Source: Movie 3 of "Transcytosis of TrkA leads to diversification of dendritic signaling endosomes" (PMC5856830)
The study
The authors culture sympathetic neurons from the superior cervical ganglia of newborn (P1) FLAG-TrkA knock-in mice in microfluidic chambers that separate axons from cell bodies. They follow endosomes carrying TrkA, the receptor for Nerve Growth Factor (NGF), after uptake at distal axons.

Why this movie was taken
It belongs to the live imaging of signaling endosomes in dendrites. Neurons (10-15 days in vitro) were deprived of NGF overnight with a caspase inhibitor; NGF and Cy3-coupled anti-FLAG antibody were then applied to the distal axon chamber for 30 minutes and washed off. White spots are Cy3 signal marking axon-derived TrkA; that this movie uses this direct label is inferred from the text. Single grayscale panel, confocal, 1 frame per second; the printed clock runs from 5:00 to 6:49 (min:s). Scale bar 5 µm. The paper says the movie is from a dendrite; no structure is labelled in the frames.

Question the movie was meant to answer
How do individual TrkA-carrying endosomes in a dendrite behave over time, alone and relative to one another?

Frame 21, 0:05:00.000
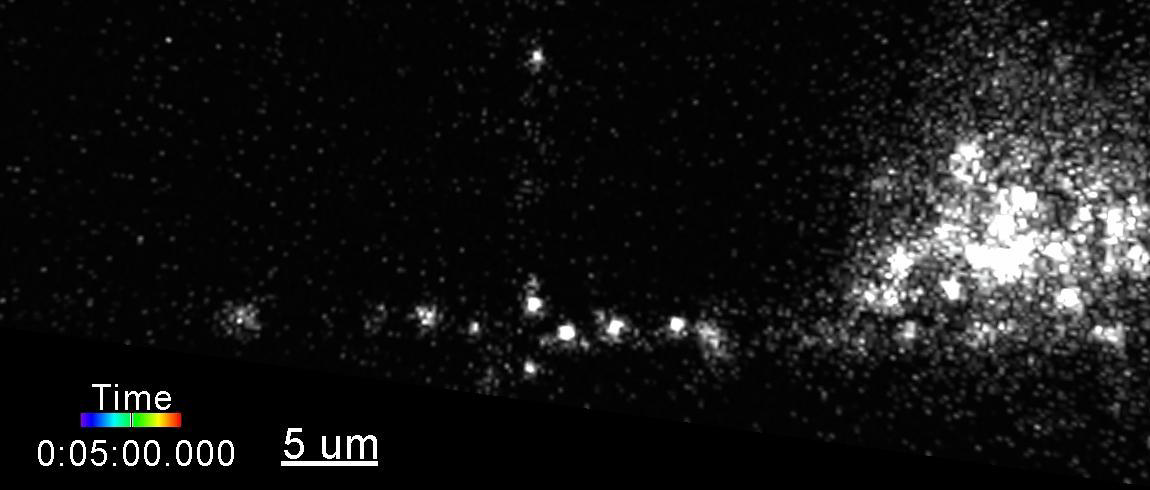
This sympathetic neuron has already carried TrkA from its distal axons back to the cell body, and some of that receptor now sits out in what is probably a dendrite. At axon terminals, NGF binds TrkA and the complex is internalised; other work shows that dynein hauls these endosomes along axonal microtubules to the soma, where they support survival and transcription. Some move on into dendrites, where TrkA signaling has been linked to postsynaptic maturation (PMC9985603). Because the anti-FLAG antibody reached only the distal axons, Cy3 puncta here should mark receptor that made this journey.

The crowded, partly fused puncta over a hazy region, about 17 µm of which lies inside the field, fit a cell body packed with TrkA endosomes, with the dense centre perhaps a perinuclear store. A sparse row of about eight puncta stretches some 25 µm away from it, roughly 2–3 µm apart nearer the soma and 5–10 µm apart farther out, as expected for separate carriers in a thin process. Some are compact and others diffuse, which could mean clustered vesicles or carriers out of focus. A few spots off this line may lie in a crossing neurite.

Dendritic microtubules have mixed polarity, so carriers could travel either way, pause, or meet. One frame cannot show which; the movie will test this.

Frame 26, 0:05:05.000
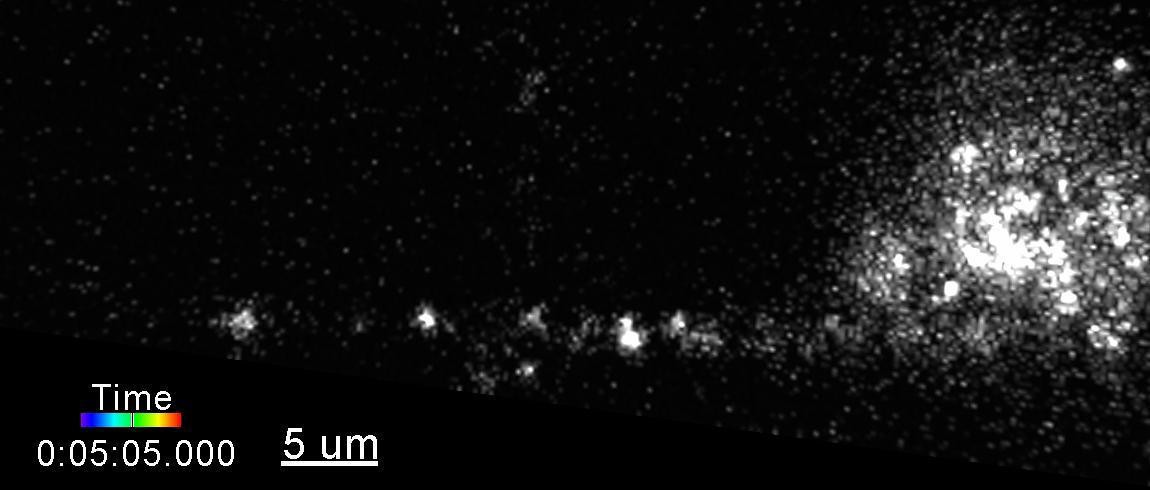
TrkA endosomes in the presumed dendrite combine long pauses with short motor-driven runs, and one run ends in an encounter. A carrier midway along the row moves toward the cell body at roughly 1.5 µm/s and reaches a nearly stationary neighbour within two seconds. The two overlap as one bright spot, resolve briefly as two, then sit pressed together about 0.7 µm nearer the soma. Separating again argues against completed fusion; tethering, or two carriers stalled at the same microtubule site, would fit, though light microscopy cannot tell contact from close passing.

Other endosomes stay put, including the two farthest from the soma, so motors or anchors are probably regulated carrier by carrier. The off-row punctum leaves the field at about 2.4 µm/s, nearly perpendicular to the row, strengthening the case for a crossing neurite. In the soma, the dense core persists while one punctum travels outward at about 1 µm/s, showing that some somatic TrkA remains mobile.

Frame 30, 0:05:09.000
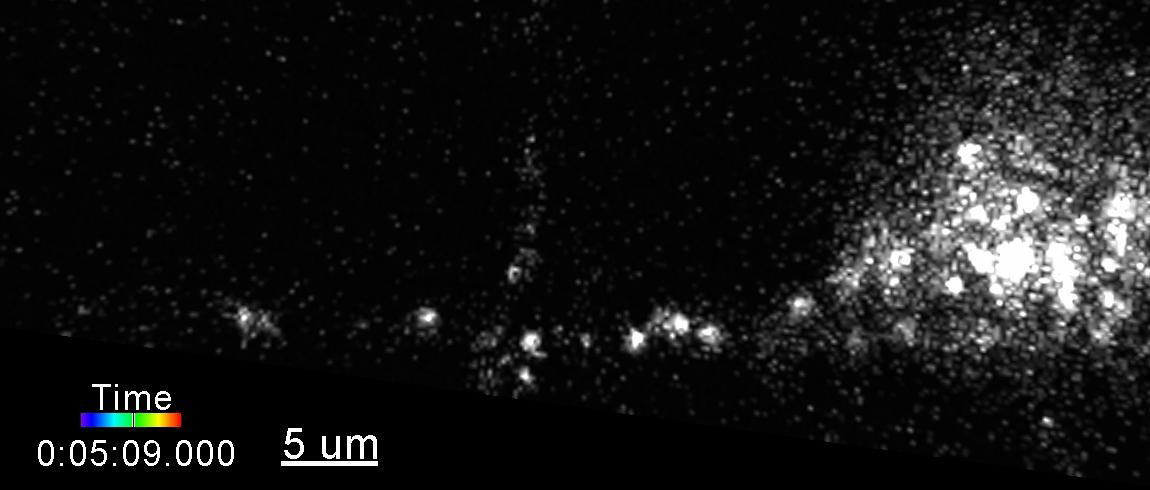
The paired TrkA endosomes come apart, so their contact was transient and not a completed fusion. The carrier on the upper side of the pair creeps about 1.8 µm toward the cell body over four seconds, while its partner hardly moves. It then stops beside another TrkA carrier, partly overlapping it, so one endosome has met two neighbours in turn. Brief tethering or a shared stalling site on the microtubules would explain this, as would passing on adjacent tracks.

Faint TrkA signal travels along the perpendicular path toward the row, supporting a crossing neurite. Where the two meet, one punctum steps about 1.3 µm across the row within a second, then stops; I had counted it as dendritic, but it may belong to that neurite.

The two endosomes farthest from the soma still hold their places. A compact carrier appears near the dendrite's base only at 5:09, so whether it left the soma or came into focus is unresolved. Somatic clusters rearrange around a persistent core.

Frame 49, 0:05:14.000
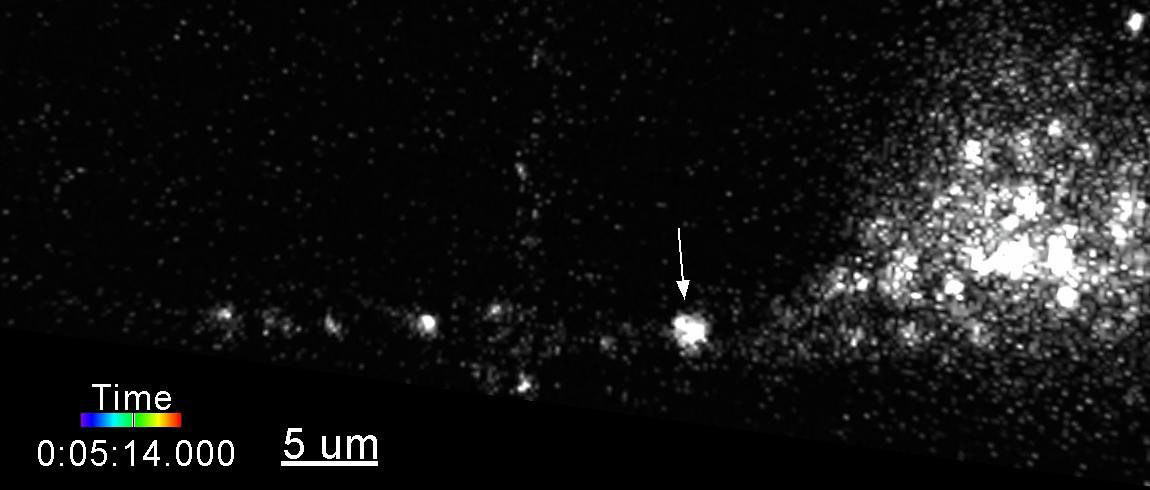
Three TrkA endosomes in the presumed dendrite converge into one compact cluster. The carrier left behind when the earlier pair separated holds nearly still until 5:11, then moves about 1 µm toward the soma in one second and rejoins its former partner by 5:13. The third, closest to the soma, barely moves until it joins them at 5:14. The total Cy3 signal of the three stays about the same as they merge, so the broad, bright spot could be pooled TrkA or simple overlap. The order suggests that one motor-driven carrier travels to two stalled ones, probably held by tethers or a shared microtubule obstacle. Fusion is possible but unproven: the earlier pair also overlapped, then parted.

The farthest TrkA patch begins to move, shifting about 1 µm outward, while a dimmer carrier probably parts from its somal side at 5:12 and heads inward at 1–1.6 µm/s, from fission or from two overlapped carriers separating. The punctum at the crossing steps on past the row at 5:10 and meets a stationary one about 2–3 µm beyond it, so it belongs to the crossing neurite. The carrier at the dendrite's base disappears by 5:11, by fast transport or by leaving focus. Beside the soma, another punctum runs outward at about 3 µm/s.

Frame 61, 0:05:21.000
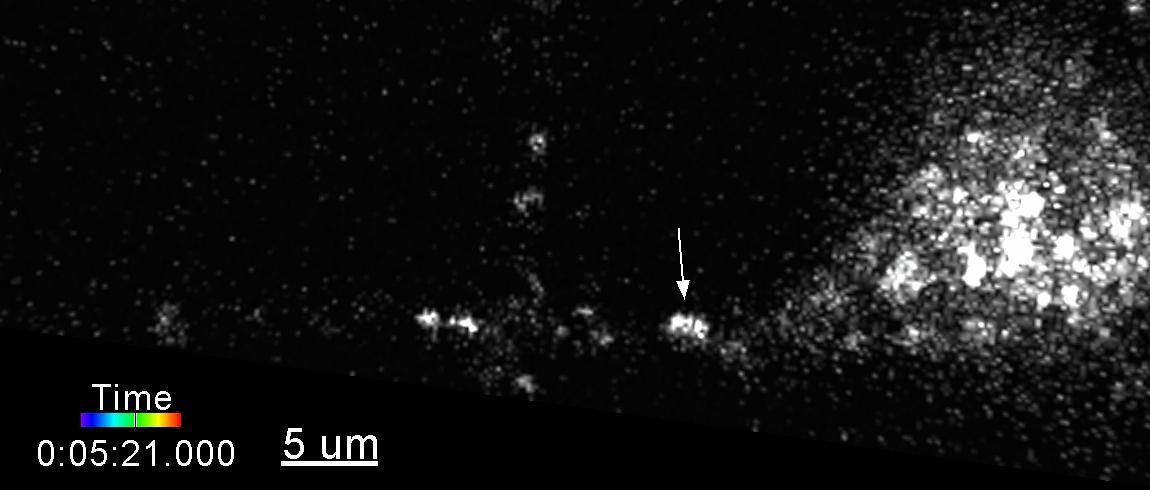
The three-carrier TrkA cluster loosens, so this meeting, like the earlier pairing, does not end in complete fusion. It becomes two-lobed by 5:15. By 5:17 a dimmer, diffuse carrier lies nearly 2 µm nearer the soma and creeps further inward, while the marked remainder stays put and still looks double. Reversible tethering or a shared stalling site explains this best, although partial fusion followed by fission could also redistribute receptor.

Further out, two TrkA carriers about 1.1 µm apart at 5:15 run toward the soma together. They draw into one brighter spot by 5:17, having covered nearly 3 µm at roughly 1.4 µm/s, a speed typical of microtubule motors. The spot dims at 5:18 as it reaches the stationary neighbour, and a punctum lies about 1.6 µm beyond that neighbour at 5:19; by 5:21 the signal there is double-lobed, while the neighbour's own position stays occupied. Both runners probably passed without stable fusion, though exchanged identities cannot be excluded.

The farthest TrkA patch drifts steadily outward, about 3 µm in seven seconds. Transport here is therefore bidirectional, consistent with mixed-polarity dendritic microtubules.

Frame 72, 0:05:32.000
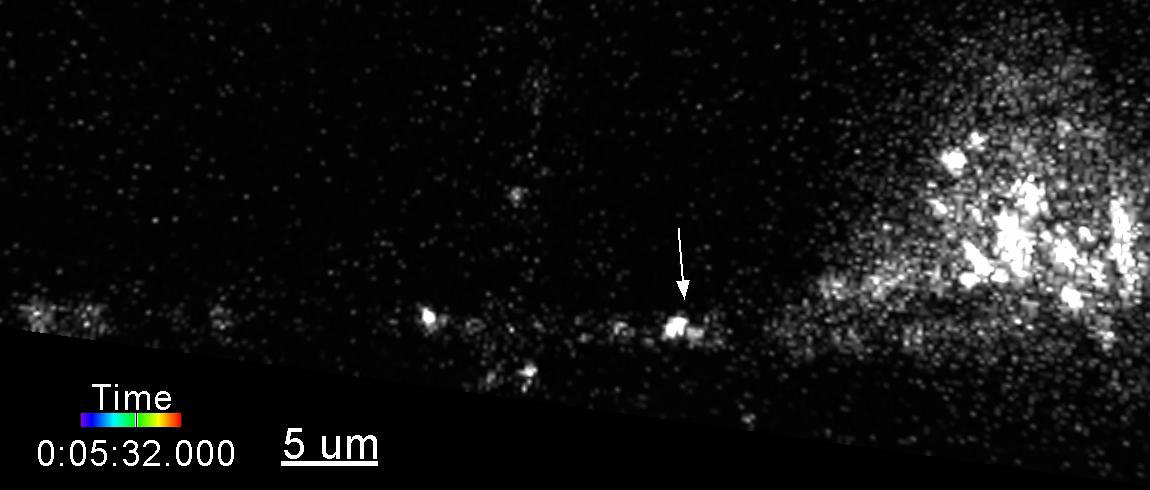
The marked TrkA endosomes keep meeting and parting without being carried away, so their association looks dynamic and locally confined. Two lobes separate by about 1.2 µm at 5:23, close up around 5:25, and form a compact bright spot from 5:28, with a dim shoulder on the somal side at 5:32. That recurrence favours tethering or a shared stalling site over a chance passing, although the final merger could still be fusion.

The pair that passed the stationary neighbour keeps heading for the soma as a double-lobed signal, then probably splits: its members are about 0.6 µm apart at 5:23 and 1.2 µm at 5:25. The leader covers roughly 8 µm at about 1 µm/s, lies against the marked cluster by 5:30 and is no longer separate at 5:31. The follower pauses near the crossing neurite, where identity is less certain, then resumes and is still about 3 µm short at 5:32. Co-migration thus need not be permanent. The neighbour they left stays put for all eleven seconds, so nearby carriers are controlled separately.

The farthest TrkA patch continues outward, while a second patch enters the distal dendrite from beyond the field around 5:30 and heads inward toward it. On the crossing neurite, one punctum travels away from the row and a fainter one later approaches it.

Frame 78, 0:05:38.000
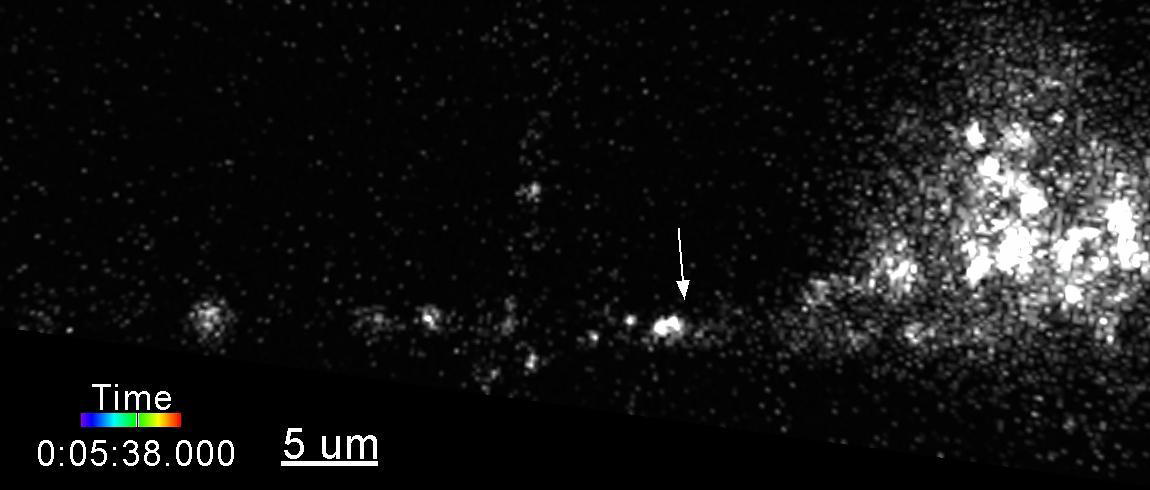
Two TrkA carriers in the outer dendrite travel toward the soma together, while another goes the opposite way, so both directions run in the same stretch at once. A diffuse patch covers about 6.7 µm from 5:33 to 5:38, near 1.3 µm/s, while a fainter carrier about 9 µm ahead advances at nearly the same speed. Matching speeds suggest the same motor class, probably dynein or a kinesin on suitably oriented microtubules. The patch holds the speed it had on entering the field and overlaps the outward-drifting one at 5:33; fainter signal then carries on outward. The two therefore probably passed each other without stopping. The stationary endosome ahead of the inbound carriers stays fixed, so this is not shared drift.

The marked TrkA cluster stays in place, and its compact spot resolves into two lobes about 0.7 µm apart by 5:38. That weakens the case for final fusion and favours continued tethering or shared stalling. A dim carrier lingers 2–3 µm distal to it without joining, and two small puncta appear there at 5:38, through splitting or arrival in focus.

On the crossing neurite, a punctum approaches the row at about 1 µm/s.

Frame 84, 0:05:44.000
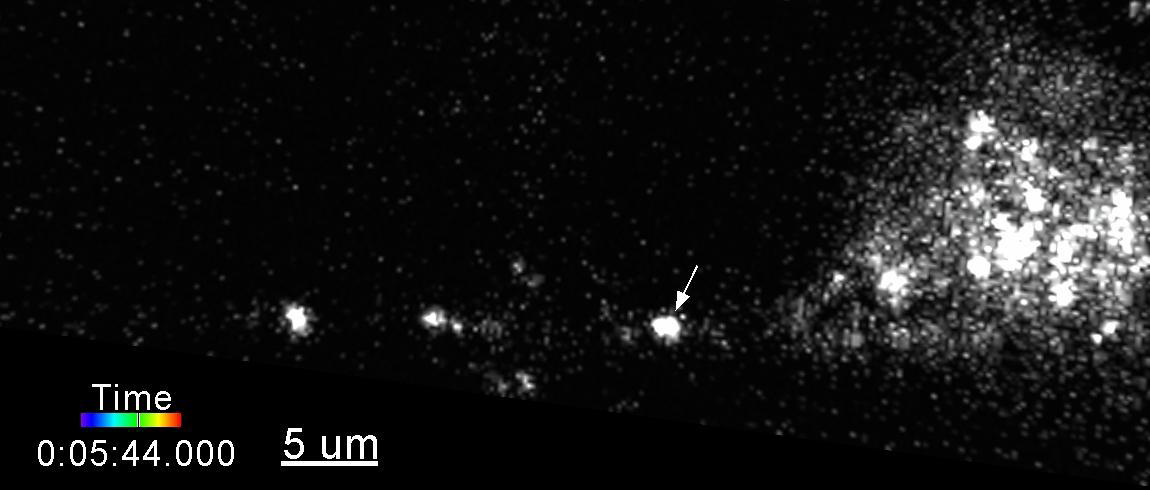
TrkA endosomes slow or stop beside other carriers at several sites, so meeting does not seem peculiar to the marked cluster. The two inward-moving dendritic carriers now diverge. The leader reaches the stationary endosome and overlaps it by 5:40; a small punctum then emerges on the somal side, about 1.2 µm away at 5:44. It may have passed, or the pair may have exchanged membrane and split. The trailing carrier, more compact from 5:40, slows from 1.4 to about 0.4 µm/s with no visible neighbour nearby, consistent with motor detachment or competition.

On the crossing neurite, a TrkA punctum approaches the row at about 1.1 µm/s, then stalls some 2 µm short; a second follows at roughly 3–4 µm/s and slows beside it. A local microtubule obstacle could hold both.

The marked lobes compact again without travelling, continuing the cycle; a small distal punctum may have joined. In the soma, two bright TrkA clusters also meet, then look two-lobed again.

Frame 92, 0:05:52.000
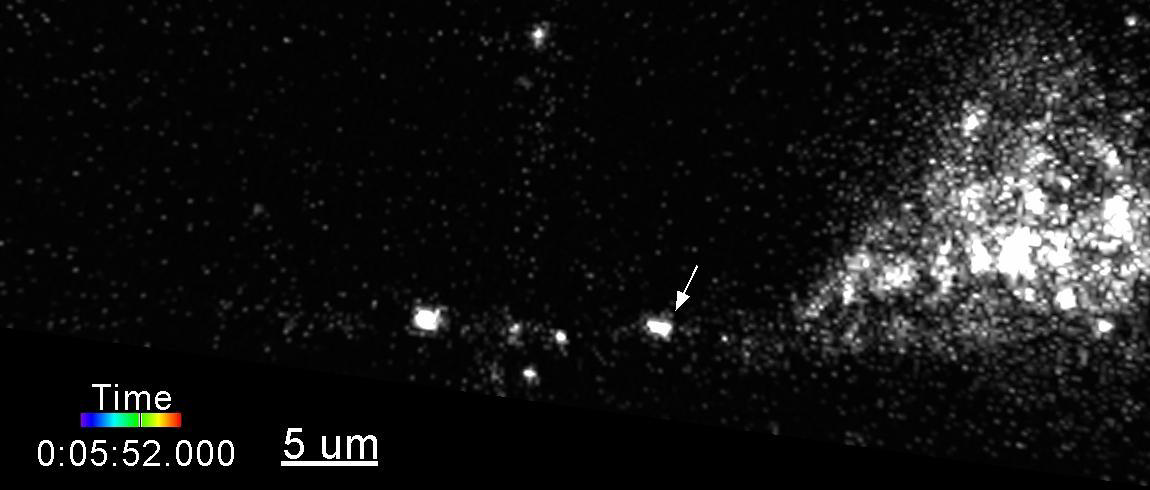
The trailing TrkA carrier re-engages motor transport and ends beside the stationary endosome, so its earlier slowing was temporary. It speeds up from about 0.5 to 1 µm/s, covering some 5 µm by 5:49, when the two are still distinct. It then slows, overlaps its neighbour at 5:51, and the pair forms one compact bright spot by 5:52. Slowing on contact again fits tethering or a shared stalling site; fusion remains possible, but other overlapped pairs have separated.

The small punctum that emerged beyond this endosome continues toward the soma, probably as the same carrier, first at about 0.6 µm/s and later 1 µm/s, stopping the frame about 5 µm short of the marked cluster. One carrier thus leaves this site as another arrives.

The marked TrkA cluster stays put, alternately compact and elongated. On the crossing neurite, the two stalled puncta move on and reach the row by 5:45; more TrkA signal appears behind them, including a bright punctum approaching at 5:51–5:52.

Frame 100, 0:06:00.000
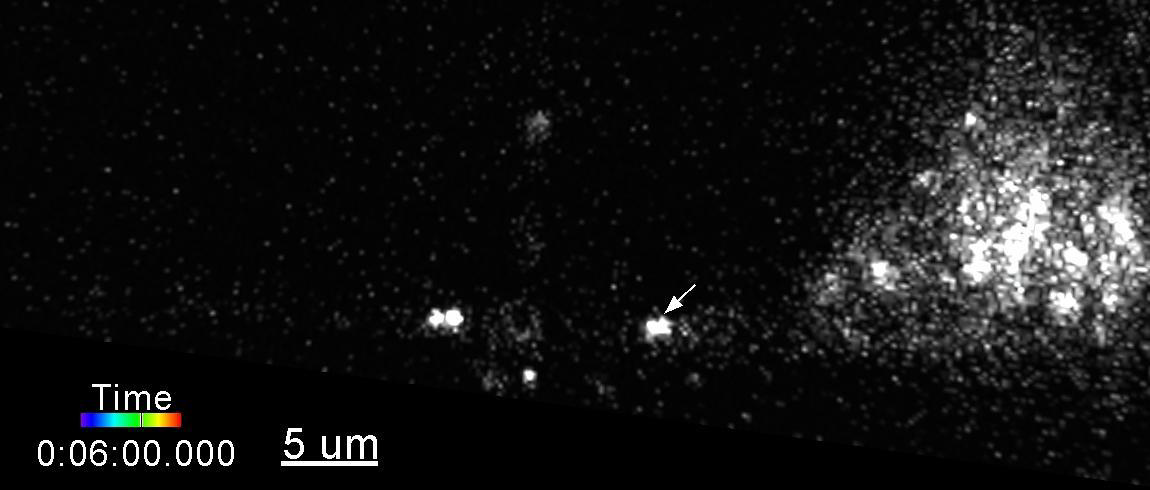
The inner TrkA carrier that left the outer dendritic meeting site now travels on to the marked cluster, so a single endosome can probably visit successive groups. It covers the last stretch toward the soma at about 1.1 µm/s, is still some 2 µm short at 5:55, and is no longer separate by 5:56. Because it does not reappear beyond the cluster, stopping there is likeliest. The enlarged cluster remains in place and looks lobed again by 5:59–6:00, as expected if its members stay partly distinct.

The outer pair's combined spot shifts about 0.8 µm toward the soma, then resolves into two puncta roughly 0.8 µm apart at 6:00. The outer one lies where the stationary endosome stood before the encounter, and the inner one is somewhat brighter, as the arriving carrier was. The arriver therefore probably slid slowly across a resident that never moved, which needs no physical link between them. This weakens complete fusion, though fusion followed by fission remains possible.

On the crossing neurite, one TrkA carrier races toward the row at 3–4 µm/s while another behind it advances, pauses around 5:55–5:57 and resumes, again showing carrier-by-carrier motor control.

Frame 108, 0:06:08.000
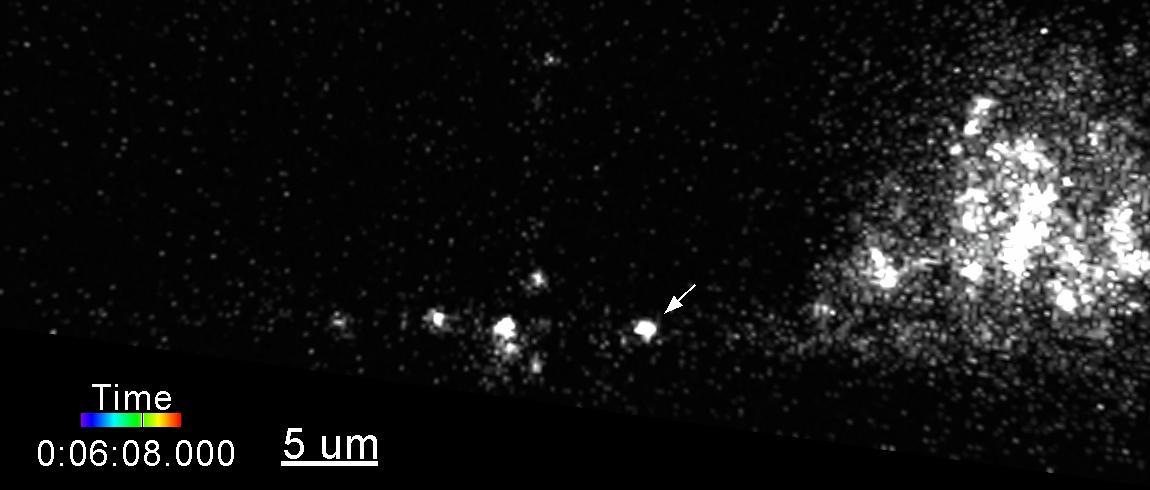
The outer TrkA pair now comes fully apart, and the bright arriver has most simply passed the dimmer resident. The inner member runs toward the soma at roughly 0.6 µm/s until 6:03, then slows near the crossing neurite, ending about 3.5 µm from its partner, which stays where it stood before the encounter. The partner is about as bright as before they met, and the departing carrier keeps nearly all of the arriver's brightness. This argues against stable fusion and gives no sign of much receptor changing hands, although saturated signal would hide a small exchange. By 6:08 the departing carrier has a dimmer companion just beside it, from fission or from a carrier in the crossing neurite.

The marked cluster stays lobed until about 6:04, becomes compact, then shifts about 0.6 µm away from the soma. This small outward step suggests a brief pull by opposing motors and narrows its gap to the departing carrier. Farther out, a faint TrkA carrier appears to head inward.

On the crossing neurite, a carrier approaches at about 1 µm/s, pauses at 6:03–6:04 some 7 µm from the row, advances faster, then halts 2–3 µm short of it. Earlier carriers stalled near there, but a pause so far out shows that no crossing is needed to stop one.

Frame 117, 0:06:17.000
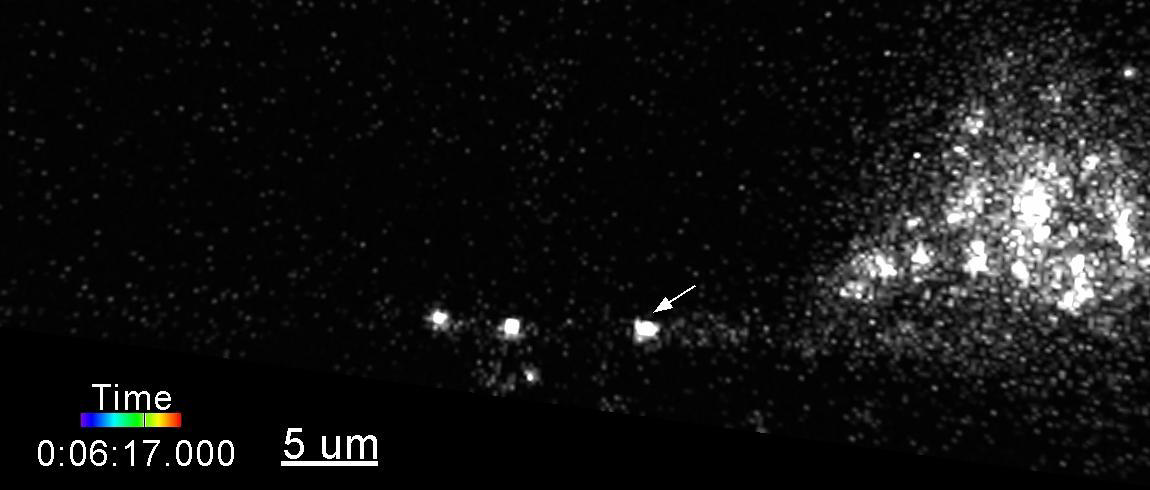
TrkA traffic in the dendrite nearly stops while the crossing neurite stays active, so pausing is local and not a neuron-wide failure of transport. The marked cluster, the departing carrier and its former outer partner hold their spacing for nine seconds, with only sub-micron shifts. This stillness suggests that anchors or balanced opposing motors hold them.

The exception is the faint inward-bound carrier. It probably runs about 4 µm in the first second and is indistinguishable from the outer partner by 6:11. The partner's brightness only fluctuates afterwards, so nothing shows that it gained receptor.

On the crossing neurite, the carrier halted short of the row resumes at about 1 µm/s, reaches it by 6:10 and probably carries on past it by 6:13, so any obstacle held it only briefly. A bright TrkA pair then races the opposite way, averaging about 3.3 µm/s from 6:10 to 6:13 with one step near 4.5 µm/s. Its two lobes stay together and become one spot by 6:14, when the run nearly stalls, as linked endosomes sharing motors would. The departing carrier's dim companion vanishes by 6:09, which weakens the case for fission.

